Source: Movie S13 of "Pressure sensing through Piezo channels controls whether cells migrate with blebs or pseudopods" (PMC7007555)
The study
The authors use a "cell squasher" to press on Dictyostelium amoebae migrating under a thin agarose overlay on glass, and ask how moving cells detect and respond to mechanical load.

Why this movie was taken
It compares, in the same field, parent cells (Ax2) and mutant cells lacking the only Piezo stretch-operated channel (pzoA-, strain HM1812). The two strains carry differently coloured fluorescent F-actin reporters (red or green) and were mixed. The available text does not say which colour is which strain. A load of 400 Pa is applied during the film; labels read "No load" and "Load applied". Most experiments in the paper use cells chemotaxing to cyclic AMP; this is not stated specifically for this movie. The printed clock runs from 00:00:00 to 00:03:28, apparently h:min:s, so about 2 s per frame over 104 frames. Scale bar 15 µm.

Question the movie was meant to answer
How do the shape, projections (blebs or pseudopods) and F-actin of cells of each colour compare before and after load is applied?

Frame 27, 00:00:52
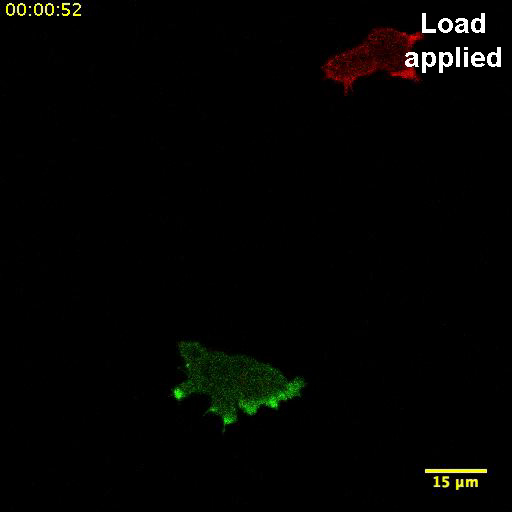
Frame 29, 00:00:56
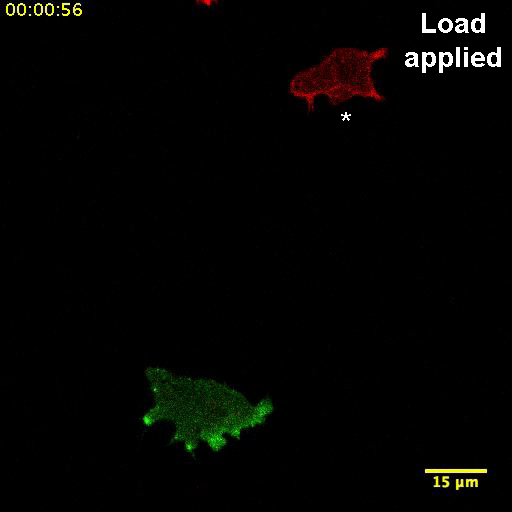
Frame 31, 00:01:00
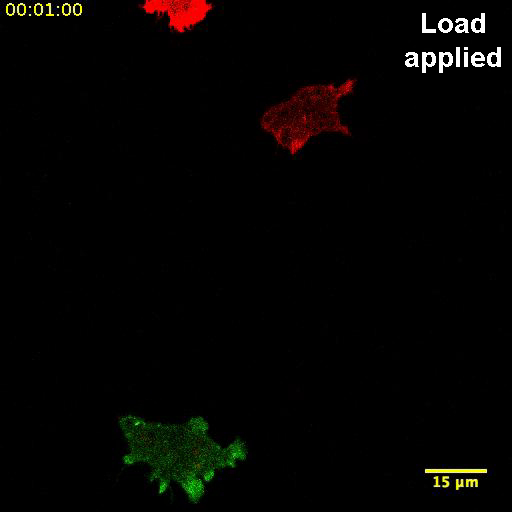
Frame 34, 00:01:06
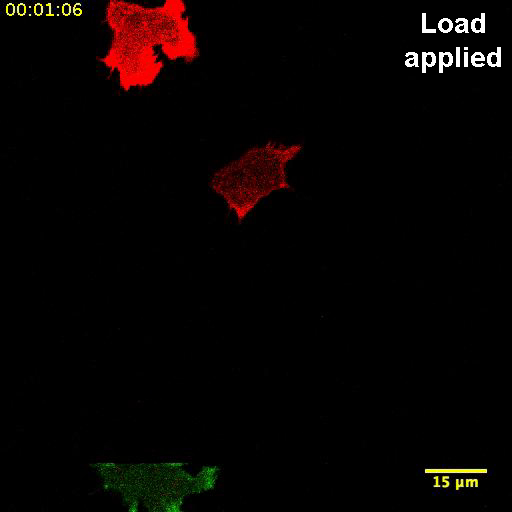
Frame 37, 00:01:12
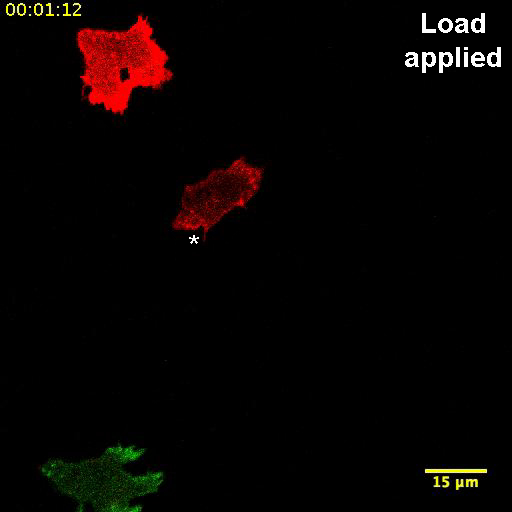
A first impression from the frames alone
Both cells open a new protrusion site on a quiet flank about 12-16 s after load, but use different machinery. Seen: at 56 s the smaller cell forms a dim bulge with F-actin left at its base. By 58-60 s the larger cell raises an F-actin-filled knob on a flank that had been smooth and poor in F-actin. Neither does this in the first seconds after the load label. Inference: both strains may detect load, or receive the effective load, at the same time, and differ only in output (bleb or pseudopod). In that case the sensor missing in one strain would select the protrusion type rather than provide all load sensing. A delay of several seconds also fits signalling or slow mechanical settling better than an instant passive burst. This is one cell per reporter and field movement occurs nearby, so coincidence is possible.

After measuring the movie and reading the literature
Two squashed amoebae sprout near-simultaneously; cause untested
When two neighbouring amoebae were squashed, the normal one bulged with a bleb and the one lacking the Piezo pressure sensor grew an actin-filled foot within about 2-4 seconds, but this is one pair of cells and the matching time is more likely chance than evidence of shared load sensing.

What cannot be settled comes first. The claim needs pseudopod onset times in many Piezo-null cells against recorded force, with sham-loaded controls. These movies hold one such cell with an actin reporter, so cause is untested.

The two events themselves are real, in one cell of each strain. The red cell is the Ax2 parent and the green cell the Piezo-null mutant. Twelve seconds after the load label the Ax2 cell pushes out a dim bulge with F-actin left at its base, where the authors put an asterisk. At about 12-14 s the mutant raises a knob; edge F-actin there climbs from about 0.9 to 1.8 times the cell median by 18 s, and it lasts as a long pseudopod. The mutant's flank had carried an actin-rich rim at 2-4 s, and the Ax2 cell is partly outside the picture then.

The delay needs no signalling step. Force is ramped over 15-20 s, and Ax2 blebbing rises from about 7 s.

The mutant's knob is most simply another pseudopod. The same cell grew a foot on its left flank before load and protruded from a low-actin flank about 70 s into load. Wild-type cells in buffer make about 0.7 de novo pseudopods a minute, so I infer about a one-in-five chance of one in 20 s, before counting that the pair was picked by eye. The paper reports no calcium rise and no cortical myosin recruitment in the mutant.

Some measurements go the other way. By a strict test for growth at an actin-poor site, the mutant has none in 20 pre-load comparisons and three in nine just after, all the same knob. Other sectors grew at the same time, though stage movement blurs the largest jump. In Movie S17 a second Piezo-null cell adds about four times more new area late under load than before, at its existing tip and after refocusing. Yet over the ramp, in frames where it is in view, it shows no new flank site and no rise. So the timing match appears in one of two mutant cells.

I therefore put chance at about 65%, an indirect or passive effect of squashing at 20%, and true Piezo-independent sensing at about 12-13%. Fig. S8A already prints these two cells, bleb and knob included, and the caption states the contrast between bleb and pseudopod. Only the timing match is unreported.

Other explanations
1. Indirect or passive effect of squashing on the mutant (about 20%): flattening, focus or stage movement exposes or prompts the foot. For: green area 5833 to 6696 px over frames 28-32 and strong field motion; two other sectors also grow. Against: F-actin in the knob reaches 1.8 times median and it persists, so it is not merely optical.
2. Piezo-independent load sensing that yields a pseudopod, the first reader's 'sensor selects the output' (about 13%). For: co-timing; strict-site count above; S17 mutant protrudes more late under load, though at its existing tip and after refocusing and stage movement; mutant bleb share is slightly higher under load in Fig. S8E, wide error bars. Against: no new flank site in S17 over the ramp; no calcium or myosin response; the second clone HM1813 shows no rise in bleb share (Fig. S9), though that does not test pseudopod onset.
3. Pure imaging artefact, no real protrusions (about 2%). Against: both persist and the bleb is marked by the authors.
Delay argument: 12-16 s does not favour signalling over passive pressure, as force is still rising.

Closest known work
PMC7007555 (opened; source): same two cells printed; reports blebs in Ax2, continued pseudopods in pzoA-, and the ramp. Left as new: only the 2-4 s timing match of one mutant pseudopod with one bleb.
PMC2668753 (opened, passages): de novo pseudopods from quiet sites, about 0.7/min beside 3.5 split/min; same kind of event as the knob, but wild type in buffer, no load.
PMC7725310 (opened, passages): pseudopod starts are stochastic; start probability 33.5%/s under agar against 14%/s polarized; hints that confinement raises starting, but steady 1.5% agar, no load step, no Piezo mutant.
PMC5051935, PMC7849737, PMC9300675 (search abstracts only, not opened): confinement and blebbing or migration mode; Piezo calcium mechanosensing. No claim about their detail.

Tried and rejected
S17 counted with two relative thresholds: new area median 0.005-0.006 before load (n=57), 0.001-0.002 at frames 66-71 (n=6), 0.018-0.023 at frames 70-76 (n=7, together with losses of 0.050-0.061 and shrinking area, so focus loss likely), 0.021 at frames 90-116 (n=27). The late rise goes against a fully unresponsive mutant but is confounded by refocusing, and events lie at the existing front. Large S17 patches at frames 59, 65 and 78-85 rejected as edge cut-off, motion or defocus. Main-movie 720 px event at frames 78-81 rejected as focus loss. With a 60 px floor the pre-load left foot gave only one hit; at 25 px it was recovered. S14: a low-actin-site event at one site in two cells, different clone and steady load, not a matched rate. S16: cells round up after cAMP, few usable frames before, in buffer; no unloaded agarose baseline. S5: Ax2 out of field at the key time. S15: slow protrusions, no load onset.

